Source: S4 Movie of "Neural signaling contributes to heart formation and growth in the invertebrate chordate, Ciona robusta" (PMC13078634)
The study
The authors map the cells of the Ciona heart and use drugs, reporters and CRISPR-Cas9 to test what neural and other signals do there. The normal heart is a contractile myocardial tube inside a pericardium; it pumps by peristaltic waves that can run in either direction.

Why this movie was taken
It shows a living juvenile, day 10 (D10) of development, from the CRISPR test of the tachykinin receptor (TACR), the receptor for a neuropeptide. The Mesp enhancer drives Cas9 in heart-lineage cells, and a pair of guide RNAs targets TACR. Plasmids were electroporated and are inherited mosaically, so animals can differ. The matching control (S3 Movie) carries a guide against GFP instead. Single greyscale transmitted-light view, with no colour marker and no labels on structures. 198 frames; frame interval, clock and scale are not given.

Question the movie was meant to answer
What do the heart's structure and beating look like in a juvenile in which TACR was targeted in the heart lineage?

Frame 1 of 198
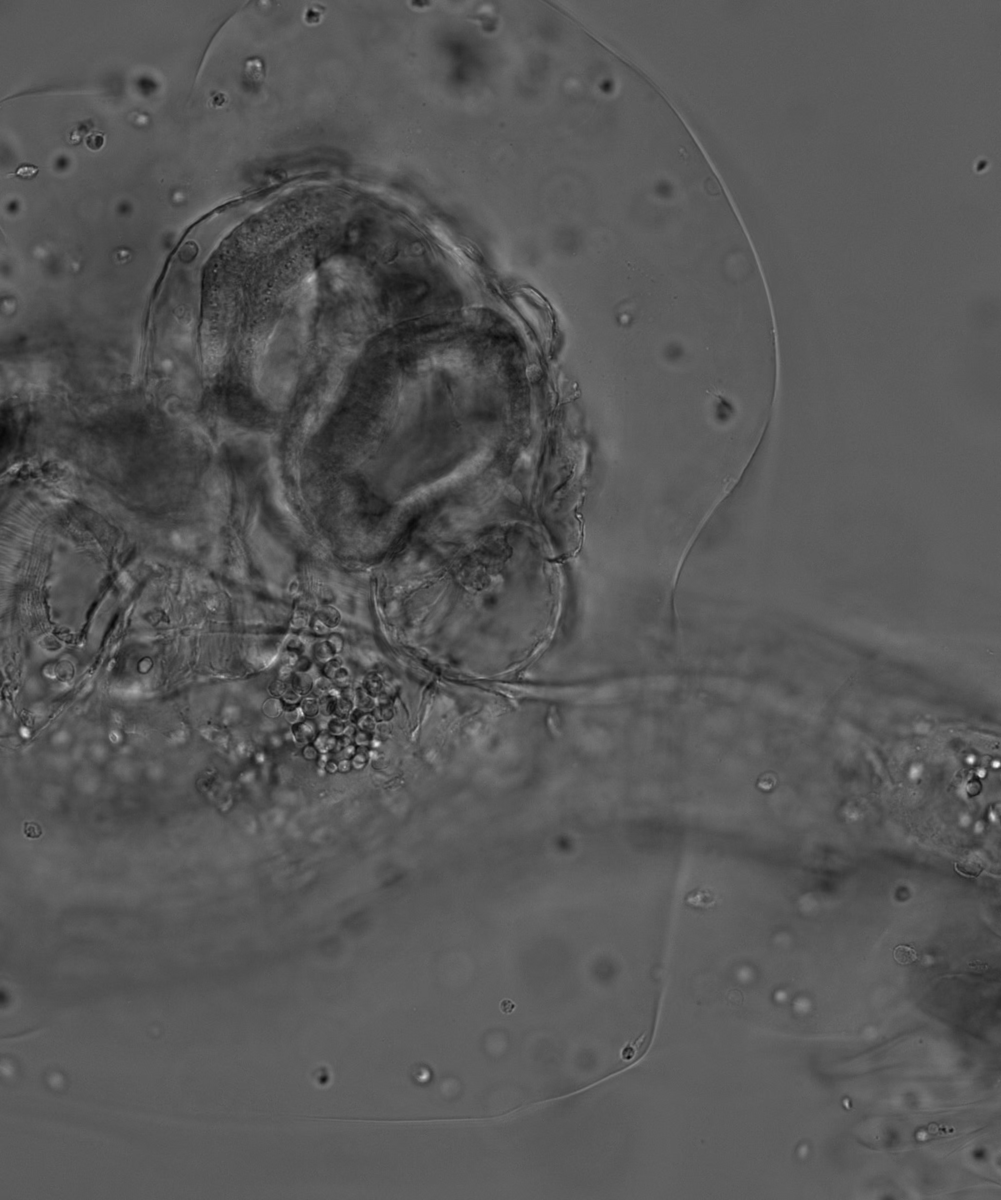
The heart of this juvenile is probably the clear, thin-walled sac tucked against the thick-walled gut loops, near the base of the stalk. The ciliated gill slits of the pharynx lie on the opposite side, and the transparent tunic encloses the body. In a normal Ciona heart, one layer of striated myoepithelial cells forms a tube inside the pericardium. Its ends open into the blood spaces, and contraction waves squeeze blood cells along it, periodically reversing direction.

Cas9 driven by Mesp should disrupt TACR in the precursors of heart muscle and pericardium (the same lineage also makes pharyngeal muscle), so the test is whether these cells need to receive tachykinin to build or run the heart. Plasmid inheritance is mosaic, so some cells may keep the receptor.

In this frame the presumed pericardium looks rounded and roomy, while irregular, folded tissue is gathered near the gut side with fine strands reaching across the cavity. I cannot trace a smooth, open myocardial tube; in the matching control movie a tube wall crosses the sac at the same position. This could mean a malformed or collapsed myocardium, a contracted phase, or a tube out of focus. Round cells, probably blood cells, are packed in a cluster beside the sac. The control has a similar cluster beside its beating heart, so it need not mean weak flow. Beating cannot be judged from one frame.

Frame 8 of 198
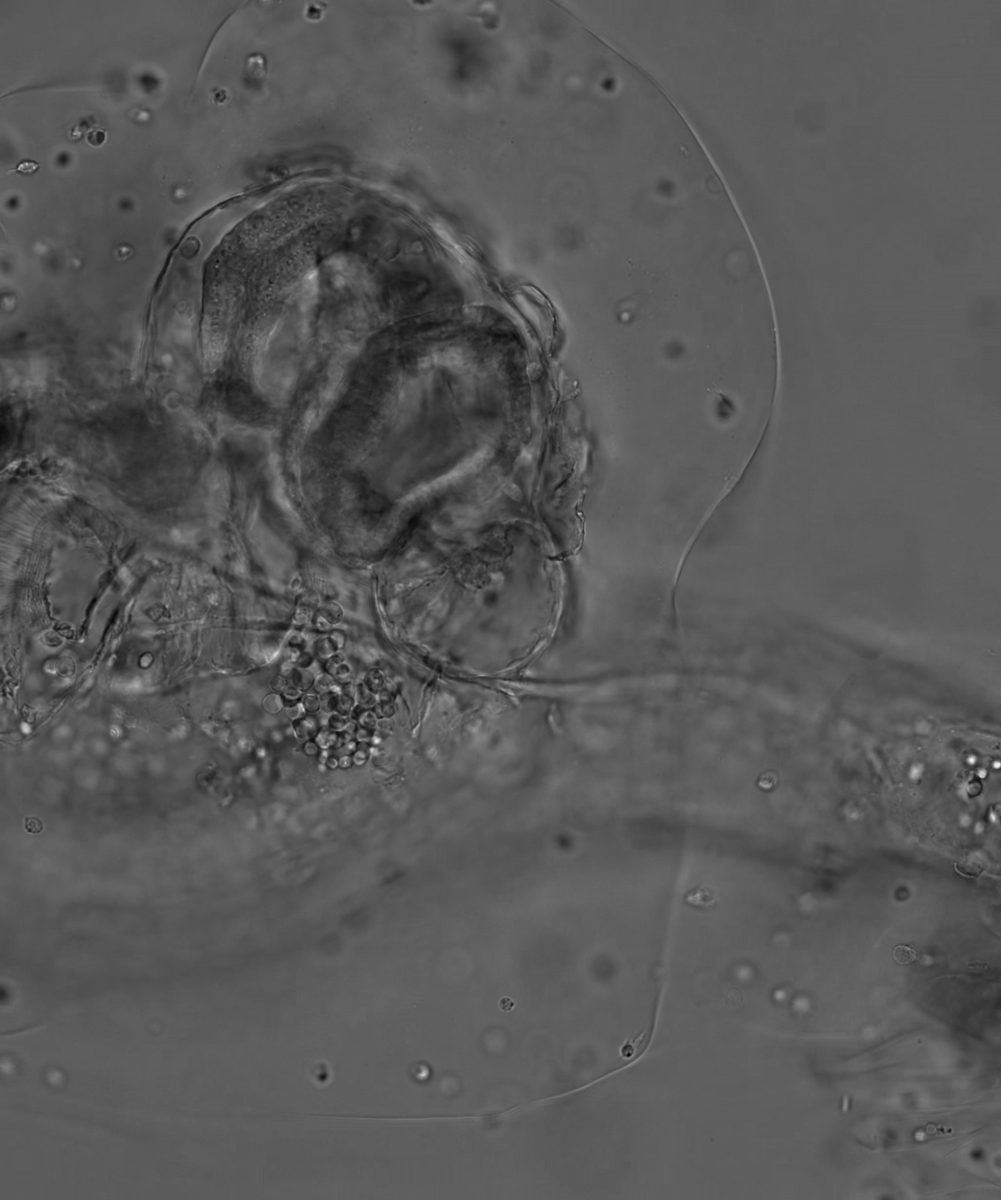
The heart muscle probably contracts once and relaxes again. The strands spread across the presumed pericardium start to change, then within one frame step the fan is disrupted and the central clump loses its compact outline. The tissue is partly reopened in the next frame and back to nearly its first arrangement by the one after. The pharynx-side wall, where the strands attach, edges inward as the tissue gathers, while the opposite wall and the gut loops stay almost still. Movement of the whole body or a focus change would not act on one side of the sac alone, so the myocardium itself is the likelier source.

No constriction travels across the cavity, so this looks like a local twitch, not a pumping stroke. The packed cells beside the sac keep the same neighbours, but such cells also stay put beside the control's beating heart, so they say little about flow.

One contraction shows that some heart muscle works in this TACR-targeted animal. It cannot give a rhythm or an effect of losing TACR.

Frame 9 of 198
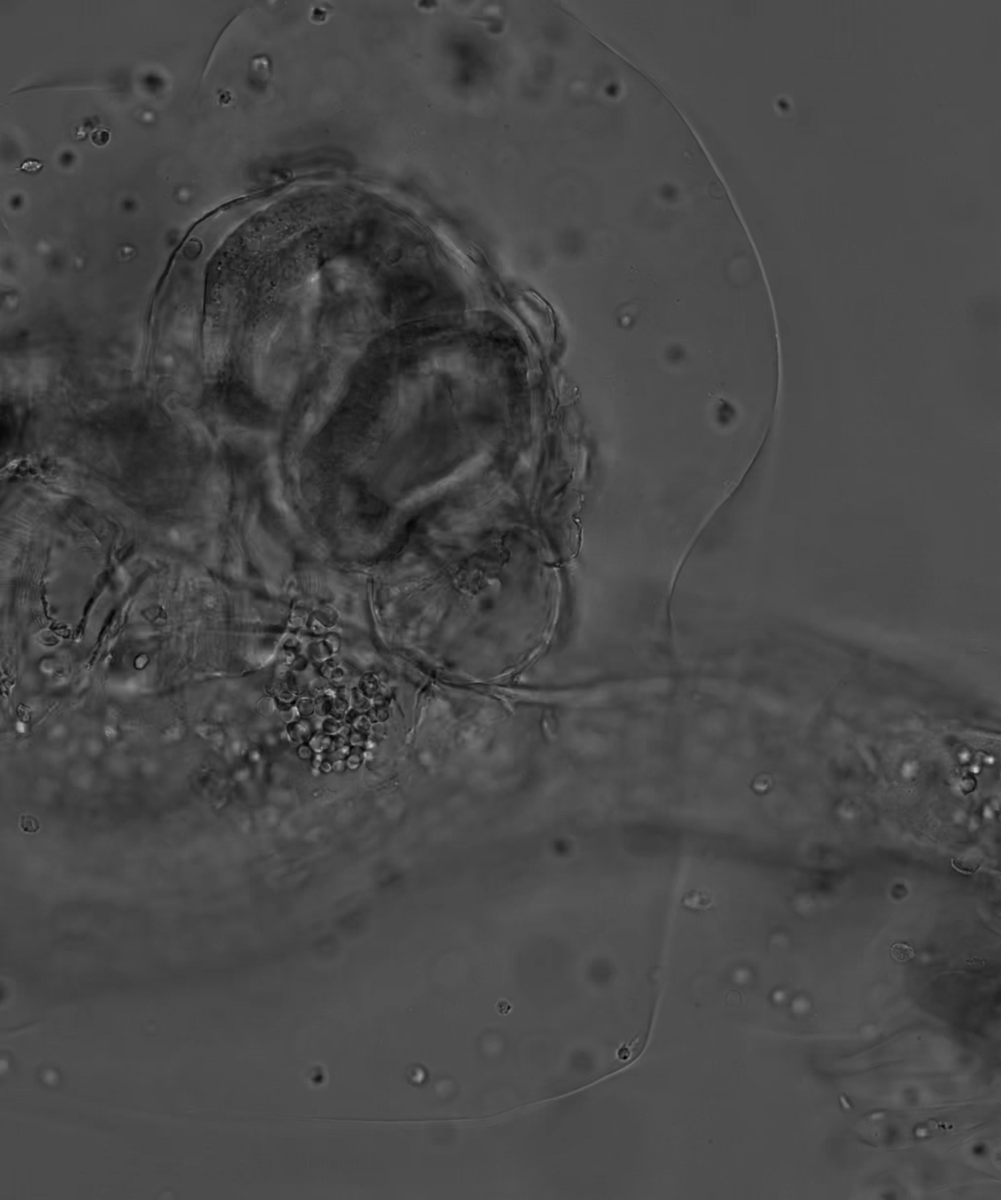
The heart muscle stays relaxed in this single step while the body shortens slightly. The strands keep their fan across the presumed pericardium and the central clump keeps its shape, so I see no contraction.

The small movement belongs to the animal as a whole. The gut and the tunic beside it shift toward the stalk, while cells within the stalk and the tunic fold shift toward the body. This convergence fits a weak twitch of body-wall muscle better than a rigid swivel. The heart sac is carried along without changing width: its opposite walls move together by the same small amount.

This step is a useful contrast with the earlier heart contraction, in which the strands refolded while the body was still. Body movement can carry the sac without refolding what is inside it. The effect of targeting TACR remains open.

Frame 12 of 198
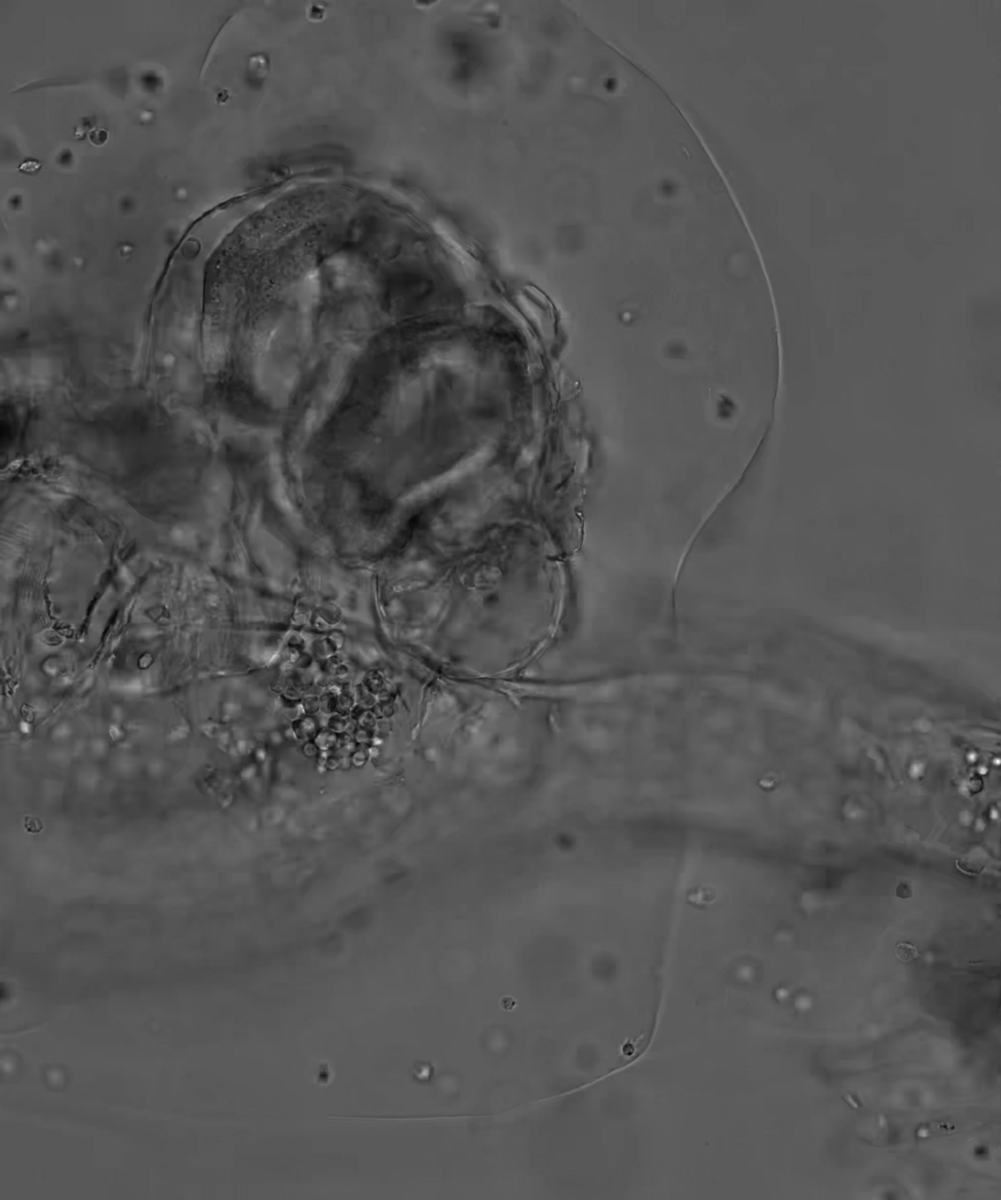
The heart muscle begins another contraction as the body relaxes from its weak twitch. The gut moves back from the stalk and stalk cells move back from the body, reversing the last convergence, while the fan of strands inside the presumed pericardium holds its form. Then, within the last frame step, the fan gives way to a distinct fold running from the wall to the central clump, and the clump itself looks reshaped. The sac outline keeps its form, so passive carriage does not explain this change.

The strands are probably myocardial wall, perhaps pleats or bundles of myofibrils, that shorten or refold as the muscle cells contract. A slight focus change may exaggerate the difference, but this is the second such change in a few frames, which makes repeated contraction of the TACR-targeted heart more likely.

I cannot follow a constriction along a tube, so effective pumping is not shown, and two contractions cannot establish a rhythm.

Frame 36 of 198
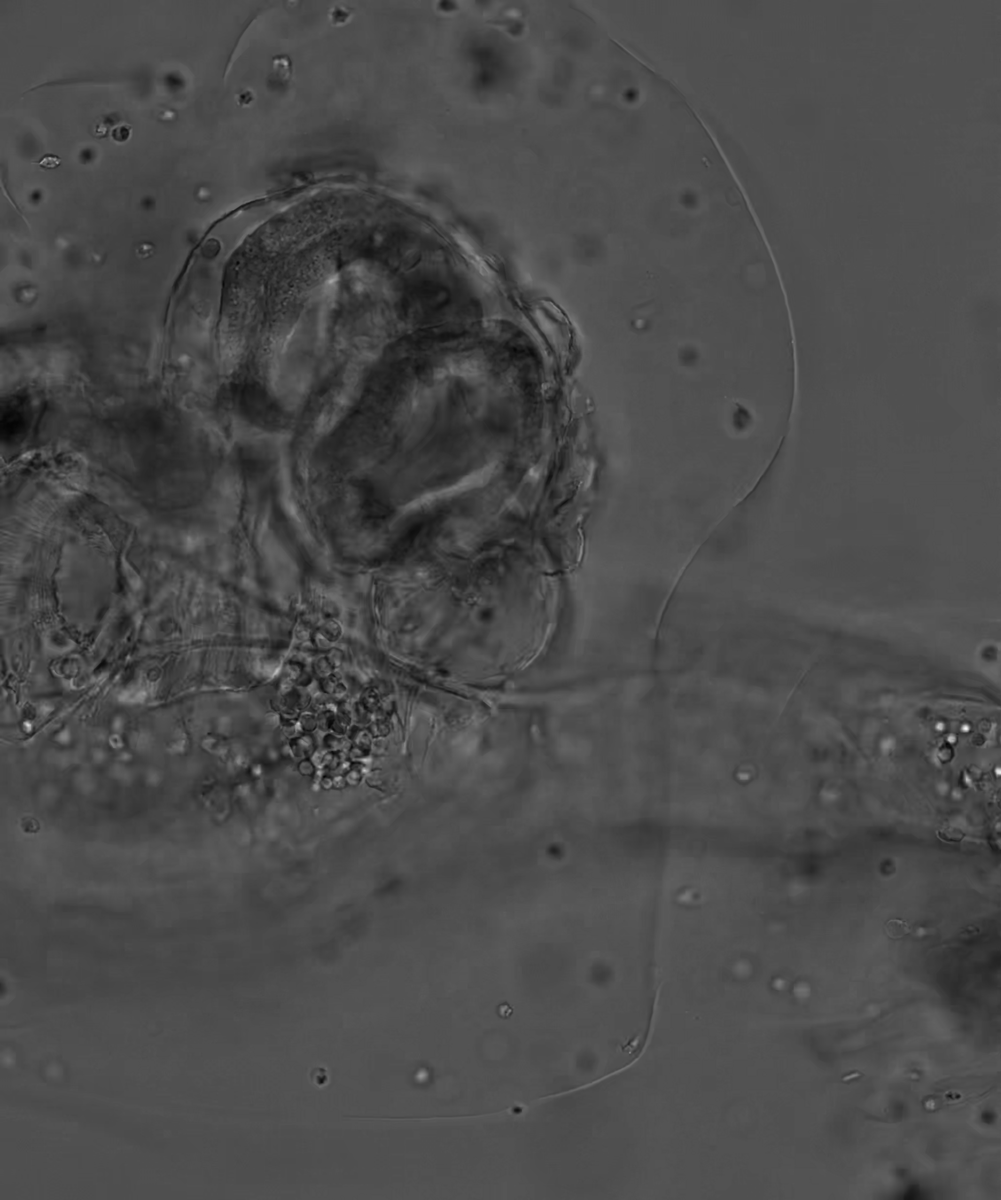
The heart muscle contracts about five times in this interval, returning to the same spread shape between most of them, so this TACR-targeted myocardium beats repeatedly. Each time the fan of strands becomes disordered and the central clump loses its compact outline for about two or three frames, then the fan reopens. Contractions follow one another after about four to eight frames, so they recur but are not evenly spaced. A small body twitch accompanies the first. During the next three the gut loops barely move, so outside squeezing does not cause them. I still cannot follow a wave along a tube.

In the last frame step the animal itself contracts strongly, at the same time as the fifth heart contraction. The gut shifts toward the stalk, cells within the stalk shift toward the body, the tunic bends in between them, and the heart sac is flattened against the gut. Body-wall muscle probably drives this. In Ciona, longitudinal body muscles also come from the Mesp lineage, so contractility there apparently survives, although mosaicism means these cells may be unedited.

The packed blood cells are squeezed together but not dispersed.

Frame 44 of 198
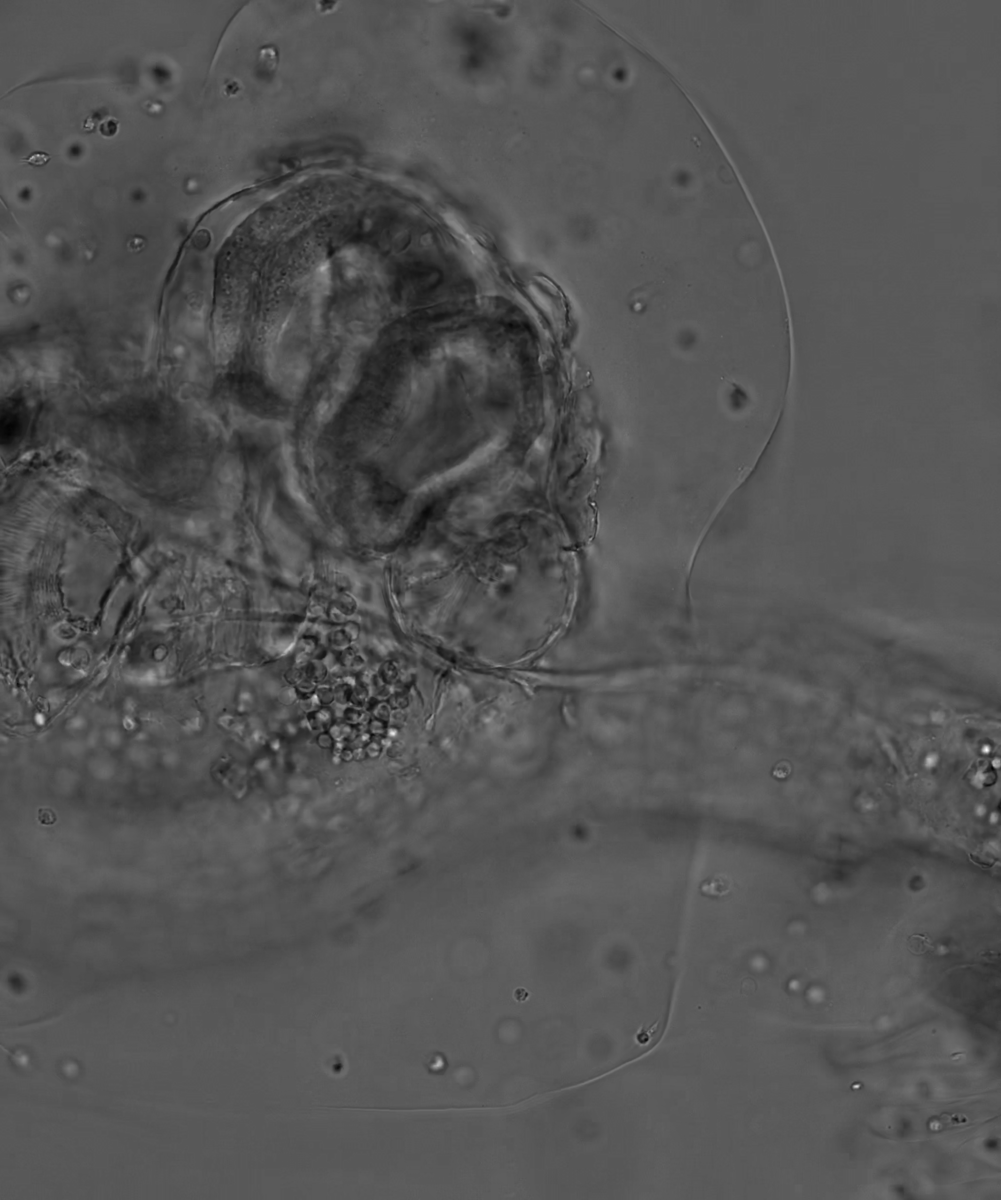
The animal relaxes from its squeeze, which supports a transient body-wall muscle contraction. The stalk and the tunic fold move back away from the body, the gut shifts away from the stalk, and the flattened heart sac springs back to a rounder shape. Most of the recovery comes in the first few frames, then it slows. Muscle relaxation plus elastic recoil of the tunic and fluid-filled body spaces probably drive it.

The heart tissue keeps moving on its own after the sac has rounded up. The strands spread into a fan, gather into a thicker fold, then fan out again while the sac wall barely moves, so body squeezing cannot explain the change. This strengthens the case for repeated myocardial contraction despite TACR targeting.

The movement stays local, with no constriction travelling along a tube. A dark body in the cavity holds its place, and the packed blood cells largely keep their neighbours, so effective pumping remains unproven.

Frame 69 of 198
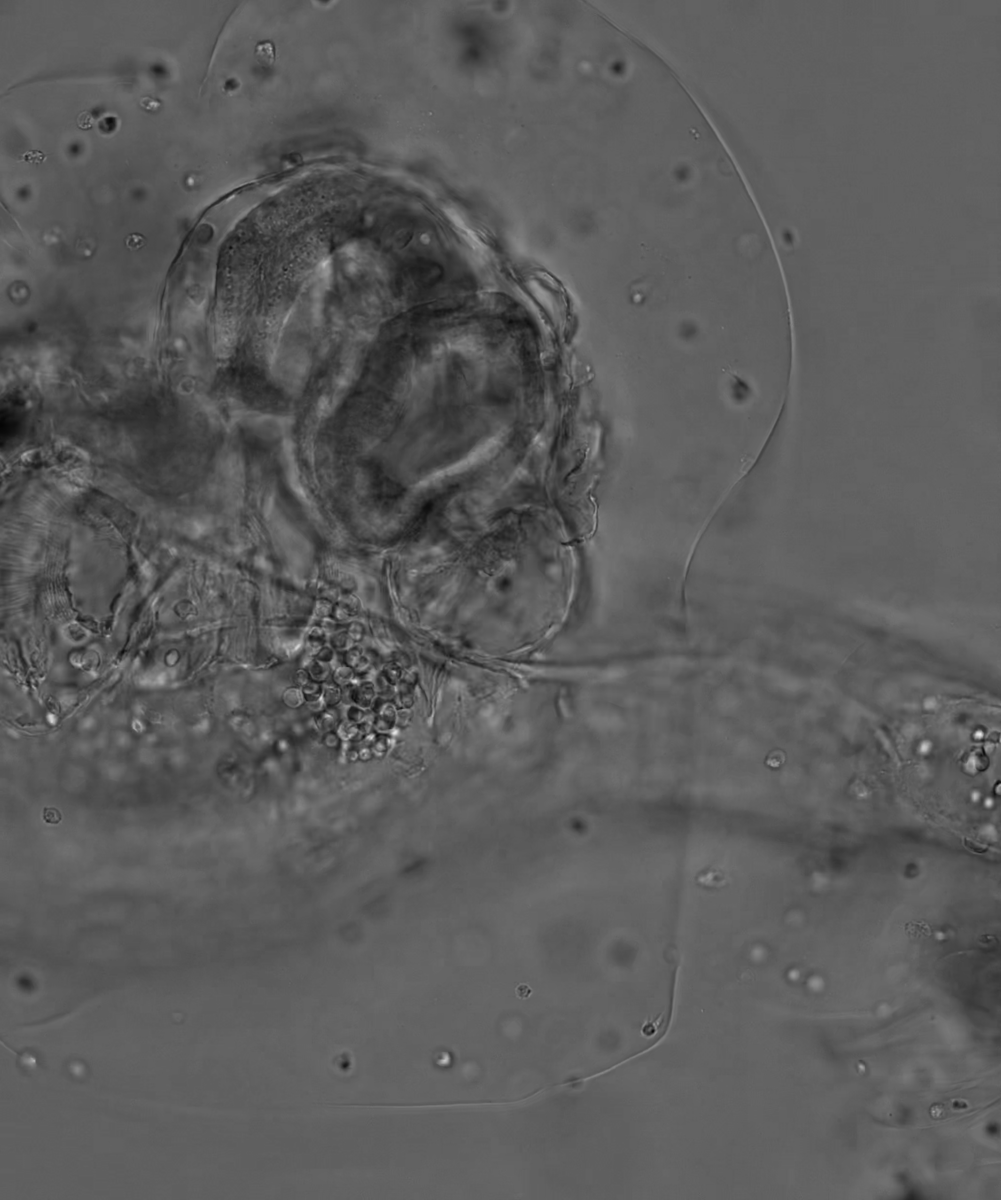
The heart muscle contracts three times while the juvenile rests, then the body wall twitches. Twice the strands that fan from the gut-side clump to the sac wall bunch and reopen within two or three frames, with quiet spells of about five to eight frames when the spread shape hardly changes. The fan is therefore probably the resting state and the bunched shape the contracted one. The gut, pharynx and stalk hold nearly the same positions through this, so these beats belong to the myocardium.

The third heart contraction coincides with a brief body twitch near the end. The pharyngeal tissues and gut shift toward the stalk, and stalk cells and the tunic fold shift toward the body, a weaker version of the earlier squeeze. By the current frame stalk and gut have already moved part of the way back, so the twitch is being released. The heart tissue has not yet regained its crisp fan.

No constriction travels along a tube, and the dark body in the cavity stays near its place. The packed blood cells are displaced by the twitch and crowded together, with no sign that the heart moves them.

